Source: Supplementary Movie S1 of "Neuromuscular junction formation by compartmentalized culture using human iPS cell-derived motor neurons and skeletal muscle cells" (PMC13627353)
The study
The authors grow motor neurons and skeletal muscle cells, both differentiated from the human iPS cell line 454E2 (muscle by doxycycline-induced MYOD1), in a Campenot chamber. Neuron cell bodies sit in a central slit; axons can grow along scratched paths, under a grease barrier, to muscle cells in the outer compartments. They examine nerve-muscle contacts formed there.

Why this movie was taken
It is part of the functional test of the coculture. Muscle cells in the compartment are loaded with Fluo-4 AM (green, brighter when intracellular calcium rises) and filmed by time-lapse fluorescence microscopy. In the protocol, 50 mM KCl is added to the slit at 30 s, to stimulate the neuron cell bodies, and KCl is applied directly to the muscle cells at 150 s as a viability check. Single panel, 360 frames; frame interval and scale are not stated, and no clock is printed.

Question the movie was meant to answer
Does calcium in these muscle cells change during the recording, and if so, when and in which cells?

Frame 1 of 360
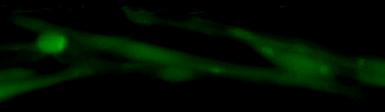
These human iPS cell-derived muscle cells, pushed into the muscle lineage by MYOD1, appear to be at rest, with Fluo-4 reporting low to moderate calcium along their length. They are long, thin, partly overlapping cells lying roughly parallel, as expected of differentiating myotubes, though fusion cannot be judged without labelled nuclei. One compact, rounded cell is the brightest. It may hold more calcium, but Fluo-4 is not ratiometric, so a thicker body or heavier dye loading would look the same; it could be an unfused, rounding or stressed cell. The few small bright spots within the elongated cells are probably dye trapped in organelles or local thickenings.

The motor neuron cell bodies lie out of view in the slit, and no axon can be identified here. In a working junction, an axonal spike releases acetylcholine, nicotinic receptors depolarize the muscle membrane, and its voltage sensors (Cav1.1) open ryanodine receptors, releasing calcium from the sarcoplasmic reticulum. KCl in the slit tests that whole chain, provided it stays behind the grease barrier. Later KCl on the muscle bypasses the nerve and asks only whether the muscle can respond. No cell shows an obvious calcium surge yet, so this frame serves as each cell's own baseline.

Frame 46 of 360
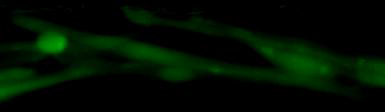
A few muscle cells have already started a slow calcium rise, although no surge or wave spreads along or between them. Fluo-4 in the short cell at the edge below the rounded one climbs from about frame 25 and ends roughly a third brighter. The slender upper cell gains nearly as much, mostly late, and its tapered far end and the rounded cell gain less. The broad cluster and the long middle cell's midsection hold close to their starting levels. The cells stay in place and their neighbours do not brighten with them, so a real calcium increase in particular cells is more likely than lamp or dish movement, though slow focus change cannot be excluded.

The slender cell's narrow neck does the opposite: it began brighter than its surroundings, dimmed within about ten frames and then stayed low. That part was probably finishing a small, local calcium rise, with SERCA pumps returning calcium to the sarcoplasmic reticulum and surface transporters exporting some. For this cell, frame 1 was therefore not a true resting baseline, as I assumed earlier.

The rises begin in separate cells at separate times, as spontaneous activity in immature muscle might. With the frame interval unknown, I cannot yet tell whether KCl has reached the slit.

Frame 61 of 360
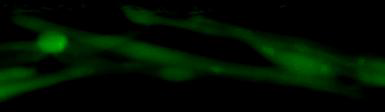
The early calcium rise continues in the slender upper cell and the short edge cell, and the broad cluster begins to join. Fluo-4 in the slender cell and its tapered far end gains about 40% over this interval, the short cell gains about a quarter, and the cluster about a tenth. The slender cell's neck, which had dimmed, recovers a little. The long middle cell's midsection and the small oval cell stay flat. No cell surges and no wave travels.

The gain builds frame by frame while the cells are still, so calcium accumulating in particular cells explains it better than movement. Sustained entry, slow release through IP3 receptors or many unresolved brief transients could all produce such a ramp.

Only at the very end does the whole culture begin to shift slightly, as it might if the dish were touched to add solution. The rise was under way well before that. If this shift marks KCl entering the slit, KCl cannot have started the rise; spontaneous activity, spontaneous transmitter release or a response to the illumination are better candidates.

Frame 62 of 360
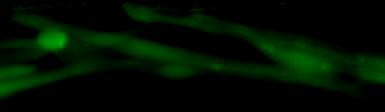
The whole culture is jolted, and the muscle cells show no calcium step with it. All the cells move together by the same small distance, mostly across their long axes, and their edges soften slightly. A twitch should shorten particular myotubes along their length and pull on their neighbours, so this is the dish moving. Fluo-4 stays near its previous level in the rounded cell, the long cells and the broad cluster.

The jolt does not explain the brightening already under way in the slender cell and the short edge cell, because that built up while the cells were still. It probably comes from solution being added: if the 360 frames span about 180 s, this is near 31 s, close to the planned KCl addition to the slit. KCl would then depolarize the motor neuron cell bodies out of view, and any nerve-driven response would have to be a new rise, or a clear steepening, from here on.

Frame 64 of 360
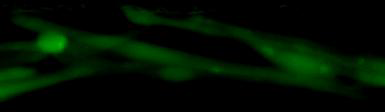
The jolt ends and the muscle cells return almost exactly to where they were, with no prompt calcium response. The culture slides back across the cells' long axes while every cell holds its length and spacing, so it moved out and back as a whole and nothing contracted. An out-and-back movement over about three frames fits a hand or pipette disturbing the dish.

Fluo-4 is close to its level before the jolt in the rounded cell, the middle cell and the broad cluster. The slender cell and its far end keep their gradual gain, and the short edge cell keeps its raised level in the restored position, which supports real calcium increases there rather than displacement.

If KCl has just reached the slit, the motor neurons may be depolarizing now. Synaptic transmission itself takes only milliseconds, but potassium must first spread to enough cell bodies, so the absence of a response over these few frames says little.

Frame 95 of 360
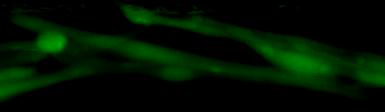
The slender upper cell and the broad cluster it leads into keep raising their calcium, and the cluster now climbs faster than before the jolt. Fluo-4 gains about 30% in the cluster's body and 40–50% along the slender cell and its tapered far end. The cell at the edge beyond the cluster brightens too. The short edge cell stops climbing and holds, the long middle cell and small oval cell gain only about a tenth, and the rounded cell passes a shallow maximum. This selectivity argues against a general change in illumination. A slight focus change could still contribute, because the cluster's small bright spot blends into its surroundings.

The slender cell's rise began before the jolt and its pace barely changes across it, so slit KCl is unlikely to have triggered it. The cluster had also just begun, but its rate roughly doubles, which leaves room for added nerve drive through repeated acetylcholine release, for KCl leaking under the grease, or for its own rise simply gathering speed.

The climb is smooth, with no abrupt onset or visible wave. A single muscle action potential normally releases calcium within milliseconds, so this is more likely sustained entry, slow store release or many brief transients blurred together. The timing alone cannot establish transmission.

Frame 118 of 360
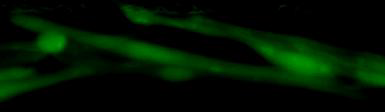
The long middle cell now joins the response, its calcium climbing gradually throughout the interval. Fluo-4 brightens most along its thick midsection and somewhat toward the end passing above the rounded cell. The broad cluster is still gaining, by more than a tenth, while the slender cell's far end has passed its maximum and starts to fade. The rounded cell dims and the small oval cell gains only slightly. The cells are thus recruited one after another, the middle cell after the cluster and the slender cell.

No wavefront crosses the middle cell and no part of it relaxes, so calcium delivery is probably outpacing SERCA-type clearance, through sustained depolarization, slow store release or unresolved repeated transients. Staggered recruitment could reflect different innervation, KCl seeping gradually under the grease, or spread from the cluster through cell contacts. A slow focus change may contribute, since the small bright spot along this cell blurs, but it would not readily explain such a steady gain. Unlike the slender cell, the middle cell rises only after the jolt, so a stimulus delivered then could have driven it, but nerve-driven, direct and spontaneous activation remain indistinguishable.

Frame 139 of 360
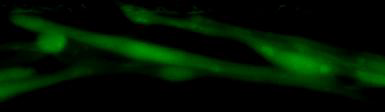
The long middle cell keeps accumulating calcium, and the rise now involves more of its length. Fluo-4 climbs steadily in the thick midsection, and the tapered end passing above the rounded cell brightens clearly too. The broad cluster roughly holds its raised level, while the rounded cell dims slightly, so brighter illumination cannot explain the gain. Spots in the cluster look crisper, suggesting some focus change, but the middle cell's smooth rise continues regardless, which makes focus a weaker explanation than I allowed.

No wavefront separates midsection from end, so calcium is probably entering or leaking from stores all along the membrane. In mature fibres, potassium depolarization typically gives a fast rise that fades as voltage-dependent release inactivates; this slow climb suggests immature coupling, gradually increasing depolarization or store-operated entry. The cell does not visibly shorten, perhaps because calcium stays below the contractile threshold or sarcomeres are immature. Nerve input remains unproven.

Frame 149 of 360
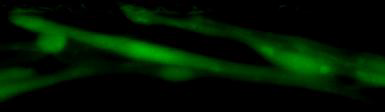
The long middle cell is still accumulating calcium, now about twice as fast as before. Fluo-4 creeps up in its thick midsection at first, then gains more over the last few frames, and the tapered end passing above the rounded cell brightens strongly too. The near part of the opposite arm, next to the midsection, also gains, but farther along, beside the broad cluster, the arm barely changes, so I overstated it when I placed calcium entry or leak all along the membrane. Release may be stronger in the midsection, though a thicker region also gives a larger signal for the same calcium rise.

The broad cluster slips slightly and the rounded cell holds, so the gain belongs to this cell. The late acceleration could mean that released calcium is recruiting more ryanodine or IP3 receptors, or that depolarization is deepening.

If the recording lasts about 180 s, the jolt at frames 61–63 matches the slit KCl addition, this frame falls about 44 s later, and direct KCl is still ahead. The delay is far longer than synaptic transmission, so slow spread of potassium, leakage or spontaneous activity all remain possible.

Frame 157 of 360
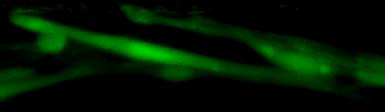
The long middle cell's calcium rise has sped up: its midsection gains more Fluo-4 signal over these few frames than over the previous interval, climbing in nearly every frame, and the tapered end above the rounded cell brightens with it. This supports the late acceleration I noted and suggests that calcium release or entry is now feeding itself, probably through calcium-induced opening of ryanodine or IP3 receptors, or that depolarization is deepening. It is still a ramp over many frames, without the abrupt jump of a single spike.

The broad cluster, the slender upper cell and the rounded cell dim slightly together, perhaps from bleaching or focus, so I would not call this calcium recovery. The middle cell rises against that trend.

Its near arm, just beyond the midsection, now brightens by about a third, a little behind the midsection, while the far arm beside the cluster stays flat. Calcium is therefore probably spreading outward from the midsection, or release is being recruited there later, which weakens my earlier idea that it spread from the cluster through cell contacts. Whether a nerve terminal lies on the midsection cannot be seen. The cell keeps its length, so no contraction is evident.

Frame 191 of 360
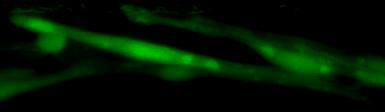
The long middle cell's calcium ramp reaches its peak and turns over. Fluo-4 in the midsection climbs quickly to a maximum around frames 163–168, about three times its early level, then fades slowly, while the rounded cell dims less, so bleaching alone is a poor explanation. Calcium release or entry is probably weakening as channels inactivate or stores run down, letting SERCA and membrane pumps catch up. The feedback I proposed was therefore self-limiting, if it operated at all.

Two compact spots emerge in the near arm, peak several frames after the midsection and persist as it fades, which suits outward spread. They may be nuclei, whose calcium lags the cytosol and decays more slowly in heart muscle cells (PMC6373492), or calcium-loaded organelles; sharper focus could contribute, though the cluster's spots change little.

In other cultured myotubes, depolarization evokes, besides the fast release, a slow IP3-dependent calcium rise around nuclei that peaks 60–100 s later (PMC4827232). If the jolt marks slit KCl and the file spans 180 s, this peak comes about 50 s after it, so a similar slow release is a reasonable guess. The other cells show no matching surge, so no shared stimulus such as direct KCl is evident yet. Nerve drive remains unproven.

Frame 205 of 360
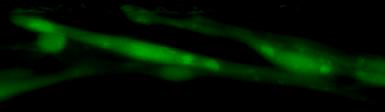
The long middle cell is in slow recovery, with calcium removal now outpacing delivery. Fluo-4 in its thick midsection fades steadily through the interval, and the tapered end above the rounded cell dims too. The broad cluster roughly holds its level and the rounded cell changes little, so bleaching or dimmer illumination explains the fall poorly. SERCA is probably refilling the sarcoplasmic reticulum while surface pumps and exchangers export calcium. A decline this smooth suggests that a weakening leak or entry still partly offsets them, rather than release having stopped abruptly.

The two compact spots in the arm toward the cluster also dim but remain distinct. That fits compartments such as nuclei following the cytosol's calcium, and makes fixed dye deposits less likely as the whole explanation. The cluster's sustained level shows that the cells recover independently. No second rise begins, and recovery alone cannot show whether a nerve started the response.

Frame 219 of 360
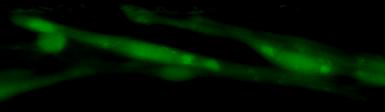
The long middle cell is still recovering slowly, its calcium removal staying only a little ahead of delivery. Fluo-4 in the midsection fades gradually, without a step or rebound, and the tapered end above the rounded cell dims too. The two compact spots in the arm fade but stay distinct, still following the cell's overall calcium.

A mature fibre clears a twitch's calcium within a fraction of a second. A fall spread over this many frames probably reflects sparse SERCA in an immature reticulum, mitochondria handing back calcium they took up, or continuing entry under partial depolarization; Fluo-4's own calcium buffering would slow it further.

The broad cluster now also dims slightly while the rounded cell barely changes. The cluster may be starting to recover, so its "sustained level" was weaker evidence for independent recovery than I claimed, though some bleaching could contribute. No cell starts a new rise, so no fresh stimulus, nerve-driven or direct, is evident.

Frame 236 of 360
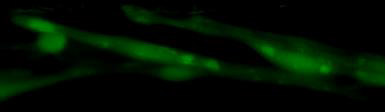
The long middle cell keeps removing calcium slightly faster than it gains it, so its slow recovery continues. Fluo-4 falls by about a quarter in the midsection without a step or rebound, and the tapered end above the rounded cell dims with it, though less. The rounded cell loses only a few percent, so bleaching may contribute but cannot account for most of the fall. This prolonged tail still fits weak SERCA clearance working against residual entry or leak.

The broad cluster now dims faster than in the previous interval, by about a tenth, which strengthens my suggestion that it is recovering from its own earlier rise.

The two compact spots in the arm fade too, but lose about half as much in proportion and stand out clearly as the surrounding cell darkens. If they are nuclei, their calcium may be clearing behind the cytosol's; dye held in organelles remains possible.

No cell begins a new rise. If the tentative 180 s timing holds, direct KCl is still ahead, and the middle cell would meet it from a falling calcium level that may not be its true resting baseline.

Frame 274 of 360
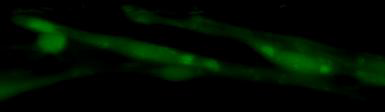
The long middle cell's midsection reaches the end of its recovery, with calcium removal and entry nearly balanced. Fluo-4 falls over the first half of the interval and then almost levels off, only a little above where the movie began.

The small oval cell beside it now drops by about a fifth, back to its starting level. It had crept up by some 40% while the middle cell ramped, then held that level while the midsection was already falling, so out-of-focus light from the middle cell cannot be the whole story; the oval cell probably had its own small calcium rise and is now clearing it. The broad cluster goes on losing signal too, about a seventh here. The lower and short cells at the edge fall well below their starting levels, so bleaching, dye loss or early raised calcium probably contributes there. The rounded cell changes least, so the loss is not uniform.

The two compact spots fade more slowly than the cytosol around them, which fits nuclei or dye-holding organelles. No cell starts a new rise, so this interval gives no sign of a fresh response to nerve input or direct KCl.

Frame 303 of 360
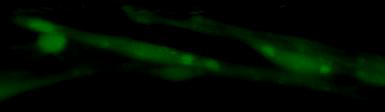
The broad cluster loses the most signal through almost all of this interval, its calcium probably drifting down from the plateau it reached much earlier. Fluo-4 fades gradually through the cluster's body, without a step, back to about its starting level, while its compact spots stay distinct. That needs only a small excess of SERCA and surface-pump export over residual entry.

The small oval cell and the edge cells fade as well. The long middle cell dims only slightly and its two compact spots fade with it; because this loss is small and shared, bleaching or dye leakage could explain much of it, so it is weaker evidence for calcium clearance than the middle cell's steep fall after its peak.

In the very last frame the trend turns: the cluster and the neighbouring cell at the edge tick up by several percent, and the rounded cell very slightly, with no movement of the culture. On my tentative 180 s timing, direct KCl would be due around frame 300, so this could be the first sign of it, but one frame is too little to call a response.

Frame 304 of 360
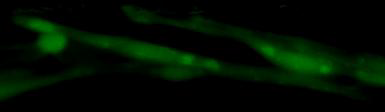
All the muscle cells in view start a new calcium rise together. Within this single frame Fluo-4 gains more than a quarter in the broad cluster and the neighbouring cell at the edge gains nearly as much. The middle cell's midsection, the small oval cell, the slender cell and the lower edge cell gain roughly 13–17%, and the rounded cell about 10%. The dim short edge cell gains about half. The faint arm beneath the cluster also shows up more clearly. The gains differ several-fold between cells and the culture does not move, so neither a lamp step nor a jolt explains them well; a small focus shift could still add to them.

A simultaneous onset in cells that earlier ramped at different times points to a shared stimulus. On my tentative timing frame 304 is about 152 s, when KCl was to be applied directly to the muscle. Raised external potassium would depolarize every membrane at once, open Cav1.1-type sensors and release stored calcium, without needing a nerve. The cluster may lead because it is more excitable or because potassium reaches it first. The gain must persist to count as a full response.

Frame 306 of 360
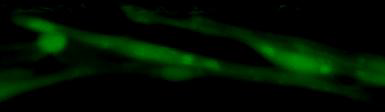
Calcium keeps climbing in every muscle cell, so the onset at frame 304 is a real, shared response. Fluo-4 gains about a fifth more in both the broad cluster and the long middle cell's midsection over these two frames, and the small oval cell, the slender upper cell and the edge cells rise with them. The rounded cell gains about an eighth and is still climbing, so it responds too, only more slowly. The cluster is already slowing while the others keep their pace. Its compact spots hold while the cytoplasm around them brightens, so defocus alone explains this poorly.

Near-synchronous onset contrasts with the earlier staggered ramps and suits a shared stimulus, probably the direct KCl, depolarizing the membranes and opening voltage-gated calcium entry and store release. Even the middle cell, which had only lately finished a large calcium rise, responds, so its stores and channels had at least partly recovered. Direct KCl could also depolarize any axon terminals in the compartment, so even this response need not be purely muscular.

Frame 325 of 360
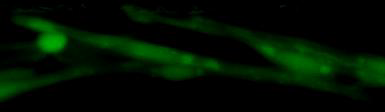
The shared calcium response peaks at different times in different cells, and the quickest are already recovering. The broad cluster peaks by about frame 308 and loses roughly half its gain by frames 321–322. The long middle cell's midsection, the slender cell and the small oval cell go on rising to about frames 310–313, and then fade. The edge cells peak later, and the rounded cell climbs throughout, ending about 60% brighter than before the response, in proportion as large a gain as the cluster's.

A common onset with separate decays suits one stimulus acting on cells that clear calcium differently. In isolated adult fibres, raised potassium also gives a calcium rise lasting only about 10 s (PMC6026899), as voltage-gated entry and release inactivate while SERCA and surface pumps clear calcium; the cluster's recovery is similarly brief if frames are half a second apart. Potassium diluting away would look the same. The rounded cell's slow climb may reflect calcium entry without a fast release system, or weak clearance in a stressed or poorly differentiated cell.

No cell visibly shortens. If direct KCl caused this, it shows that these cells can respond, and not that a nerve drives them.

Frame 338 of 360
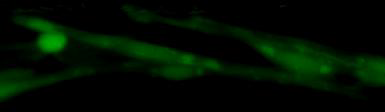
The elongated muscle cells are coming down together after the shared rise at frame 304, with calcium export and store refilling now ahead of entry. Fluo-4 falls by about a fifth in the long middle cell's midsection and the slender cell's far end, nearly as much in the broad cluster, and less in the small oval cell and the edge cells. No cell rebounds or starts a second rise. If potassium remains raised, this suits inactivated calcium channels and voltage-dependent release; dilution of the KCl would also fit.

The rounded cell has reached its maximum and is only just starting to decline, losing about 3%. Its near-stability argues against simple lamp dimming or heavy bleaching as the cause of the others' fall. Poor calcium clearance in a stressed, immature or non-muscle cell is one possible reason for its difference. The middle cell's midsection is back to the level it had just before the response, so here too the late rise was a complete, brief transient.

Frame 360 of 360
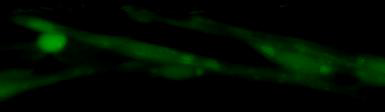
The muscle cells end the recording still settling, with calcium export ahead of entry. Fluo-4 falls by about 15% in both the broad cluster and the long middle cell's midsection, and the small oval, slender and edge cells dim too. The rounded cell now declines as well, by about 7%, but stays brighter than at the start. The cluster and midsection finish slightly below their starting levels, so some bleaching or dye leakage is likely.

Across the movie, calcium changes in two ways. First come slow, staggered ramps: the short edge cell and slender cell before the jolt at frames 61–63, then mainly the cluster, then the middle cell. Later, every cell rises together from frames 303–304 and recovers at its own pace. If the file spans about 180 s, the jolt falls near slit KCl and the shared rise near direct KCl. The earliest ramps then cannot be due to slit KCl. The middle cell's large ramp follows it by tens of seconds, far longer than synaptic transmission, so slow potassium spread, leakage or spontaneous activity remain alternatives. The late rise shows that the cells can respond; nerve drive would need testing with a receptor blocker or neuron-free control.

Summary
In a working junction, axonal acetylcholine depolarizes muscle, Cav1.1 and ryanodine receptors raise calcium, and SERCA and surface pumps clear it. Fluo-4 reports only that calcium step; nerves and membrane voltage are unseen. No clock is printed, but about 0.5 s per frame is well supported: the culture is jolted out and back at frames 61–63 and all cells respond from 303–304, matching KCl at 30 s and 150 s. A companion recording of the same length (Movie S2) shows both at the same frames.

The short edge cell and the slender upper cell began slow calcium rises before the jolt, from about frame 25 and frame 45, while the slender cell's neck first dimmed. The broad cluster began to rise shortly before the jolt, climbed faster after it and peaked near frame 127. The long middle cell rose mainly after frame 95, accelerated after about 139, reached about three times its early level near 163–168 and recovered by about 255–270. From frames 303–304 every cell rose together, most by 20–90% and the dim short edge cell about threefold. The cluster peaked by 308, the middle cell near 312 and the rounded cell near 325. No cell visibly contracted.

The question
Yes, calcium changes, in two patterns. Before direct KCl, particular cells ramp slowly and in turn: short edge and slender cells (from about 25–45), cluster (from about 50, peak 127), middle cell (about 95–255, peak 163–168), with a smaller rise in the small oval cell. From 303–304 all cells in view respond nearly at once, including the rounded cell, which climbs more slowly. The simultaneous onset and the timing fit direct KCl and show that the muscle can respond.

The movie does not show that nerves drove the earlier ramps. The first ones precede the jolt, so slit KCl cannot have started them if the jolt marks its addition. The cluster's steepening and the middle cell's ramp come after it, but the middle cell peaks about 50 s later. Nerve drive, leaked KCl and spontaneous activity remain possible, and Fluo-4 gives no absolute concentration; bleaching and slow focus change could add to the declines.

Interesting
First, slow calcium rises start before any stimulus is evident, here and in some cells of Movie S2. They may be spontaneous, or driven by spontaneous transmitter release or by the light. I am confident of the order; a long unstimulated recording of neuron-free cultures, and one with a nicotinic blocker, would separate these.

Second, two compact spots in the middle cell's arm, and the compact body at its end above the rounded cell, peak slightly after the midsection and take about twice as long to fade (half-fall in roughly 40 s or more, against 20 s). They may be nuclei: nuclear calcium lags and decays more slowly in heart cells (PMC6373492), and depolarized myotubes show slow, IP3-dependent calcium rises mostly around nuclei (PMC4827232). Dye-loaded organelles are the alternative. Confidence in the kinetics is good, in the identity low; a live nuclear dye with nuclear-targeted calcium sensors, and an IP3-receptor blocker, would tell.

Third, cells that ramp at different times respond together at 303–304 but recover at very different rates: the cluster loses half its gain in about 7 s, while the rounded cell keeps most of its gain to the end. Differences in SERCA, channel inactivation or muscle identity could explain this. Confidence is moderate; the same recording followed by staining for SERCA and myosin heavy chain, with time-stamped KCl and a tracer dye, would test it.

